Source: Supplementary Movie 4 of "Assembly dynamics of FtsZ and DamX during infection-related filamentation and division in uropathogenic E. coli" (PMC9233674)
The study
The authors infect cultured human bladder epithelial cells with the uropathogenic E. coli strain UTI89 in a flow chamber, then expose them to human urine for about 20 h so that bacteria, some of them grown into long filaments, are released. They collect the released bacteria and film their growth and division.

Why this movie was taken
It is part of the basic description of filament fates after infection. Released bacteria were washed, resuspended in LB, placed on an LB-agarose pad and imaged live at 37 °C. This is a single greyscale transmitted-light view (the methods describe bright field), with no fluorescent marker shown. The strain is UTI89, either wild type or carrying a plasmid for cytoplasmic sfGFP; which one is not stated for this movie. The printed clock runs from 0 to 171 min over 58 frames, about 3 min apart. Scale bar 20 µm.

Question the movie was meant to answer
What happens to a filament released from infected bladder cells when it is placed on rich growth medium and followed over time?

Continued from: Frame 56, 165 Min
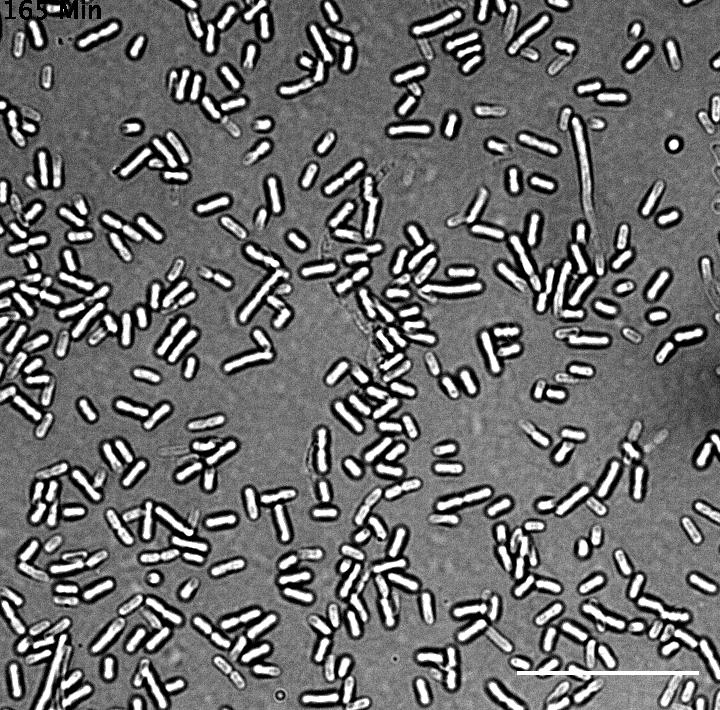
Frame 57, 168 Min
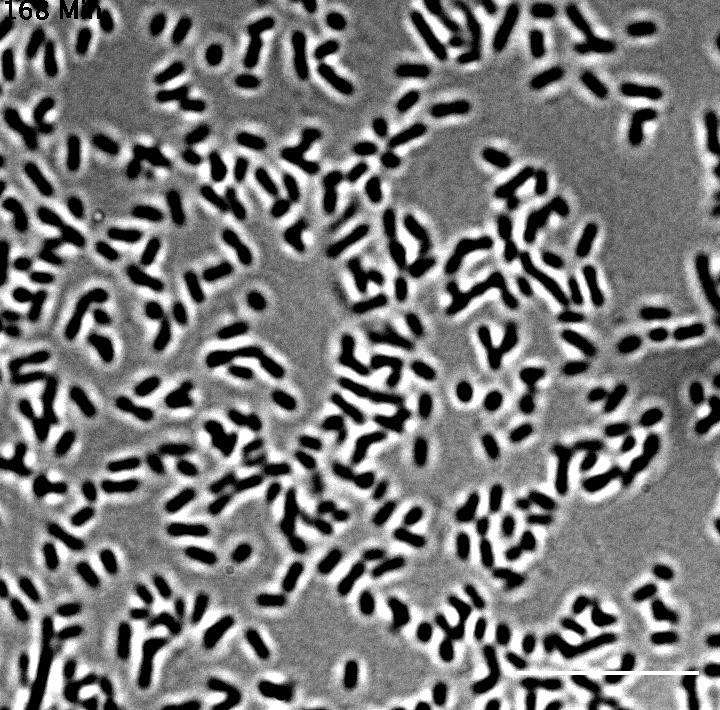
The living bacteria keep redistributing around the anchored remnant, and nothing shows that they grew or divided in these 3 min. Most rods have changed neighbours again, and the 17 µm filament is no longer recognisable, so swimming or flow still dominates. A long cell cut off by the lower edge stays nearly in place, so not every cell is equally mobile. A few round profiles are probably rods tilted or standing on end.

The focal plane has shifted enough to reverse cell contrast, so touching rods merge into apparent hooks and branches. These are not real branched cells, and septa cannot be judged here.

The dead shell is hard to make out, because a thin, empty envelope is the first thing lost to defocus. Two dim, blurred streaks, one along its upper curve and a shorter one near its lower part, are probably what remains visible of it, although tilted rods could look similar. Rods remain bunched along its middle path, which suggests, without proving, that the remnant is still there and slowing the cells that pass.

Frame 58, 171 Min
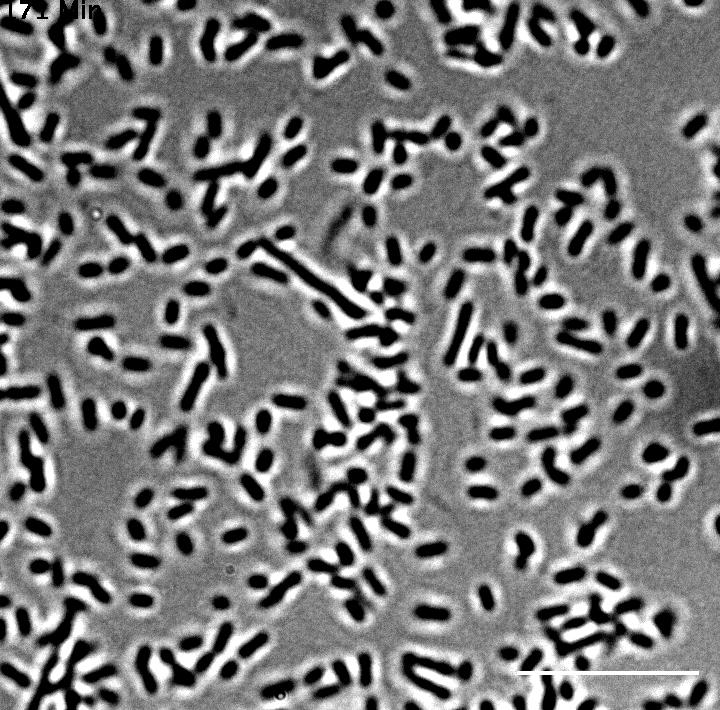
The dead filament ends the movie as a passive remnant among living bacteria that are still moving. A faint curved strand shows above the crowd and a shorter one beside its lower part, both close to where dim pieces lay 3 min ago. Rods hide any link between the strands, so breakage stays unresolved. Rods are still about twice as dense along the path between them as elsewhere. None of them can be matched to a rod there 3 min earlier, which fits brief snagging on an anchored sacculus with steady exchange of cells.

An intact filament about 14-15 µm long now lies with one end against this crowd; it must have been carried or swum there, and may be one seen earlier. Paired and pinched rods persist, but no division can be followed.

Over 171 min on LB, this filament contracted, lost its contents and never visibly elongated or divided. Its death, probably from earlier envelope damage, is one possible fate, and the surrounding rods cannot be counted as its progeny.

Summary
This UTI89 filament kept building side wall during infection without dividing. A living *E. coli* holds such a wall stretched by turgor and divides where FtsZ assembles a septum; neither turgor nor FtsZ is imaged here. The filament starts at about 54 µm, continuous and dense (0 min), but shortens to about 49 µm by 24 min and 45 µm by 42 min, fading as it does. This fits turgor loss and leakage through a damaged envelope. Blebs appear at the inner bend from 27 to 33 min. Contraction then slows and becomes one-sided, continuing mainly around the bend, and ends by about 80 min, leaving a hollow, probably peptidoglycan-supported shell that changes little until about 132 min. From 135 to 144 min it loosens and is bent into an S as loose particles stream past, still about 45 µm long and in one piece. From 150 to 153 min living rods flood in by swimming, flow or spreading; many are pinched or paired, and some intact filaments follow. The shell remains among them, partly hidden, and may have broken.

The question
The movie partly answers it. This filament did not recover: on LB it contracted, emptied and made no visible septum or new length (0, 24, 42 and 84 min), then persisted as a limp shell (144 min). The authors' legend also calls it non-viable. Loss of viability is therefore one fate of a released filament, but one cell cannot show how common it is. The dense rods that could suggest filament division arrived within minutes and lay around an undivided shell (153-159 min), so they cannot be counted as its progeny; the legend attributes them to filaments outside the frame reverting to rods. In the companion Movies 1 to 3, neighbouring released bacteria elongate and divide, so failure of this filament is probably its own. Those movies also show that death is not uniform: in Movie 1 a growing filament empties abruptly between 105 and 115 min, and in Movie 2 a non-viable one keeps its length and fluorescence for 140 min. The cause of death here is unknown; damage before imaging is probable, since shrinkage began in the first minutes.

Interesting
First, the filament had shortened by about 9% at 24 min, before clear blebbing, so pressure may have fallen through a small leak before the envelope opened locally. That matches the roughly 10% wall stretch relieved by removing turgor in other *E. coli*, where lysis gave a larger contraction (PMC8418109), and the final shortening here is indeed larger, about 17%. The shortening is clear but its cause is only probable. Propidium iodide, a membrane-potential dye and cytoplasmic sfGFP, imaged together, would order these events.

Second, blebs emerged at the sharpest bend, which may mark a weak wall site or a stalled septum. The stretch through this bend also went on shortening after the lower half had nearly stopped (42-75 min). With one cell, confidence is low. Many dying filaments could be mapped for curvature, with fluorescent D-amino acids for the wall and tagged FtsZ or DamX for septa.

Third, rods stayed up to about twice as dense along the shell's path as elsewhere (159-171 min), although the individual rods there were replaced from frame to frame. The shell may simply slow passing cells, or weak surface adhesion or released nutrients may draw them. The crowding is clear but its cause is open. Purified sacculi, inert fibres of similar size, and rods lacking flagella or type 1 pili could be compared in the same liquid film.

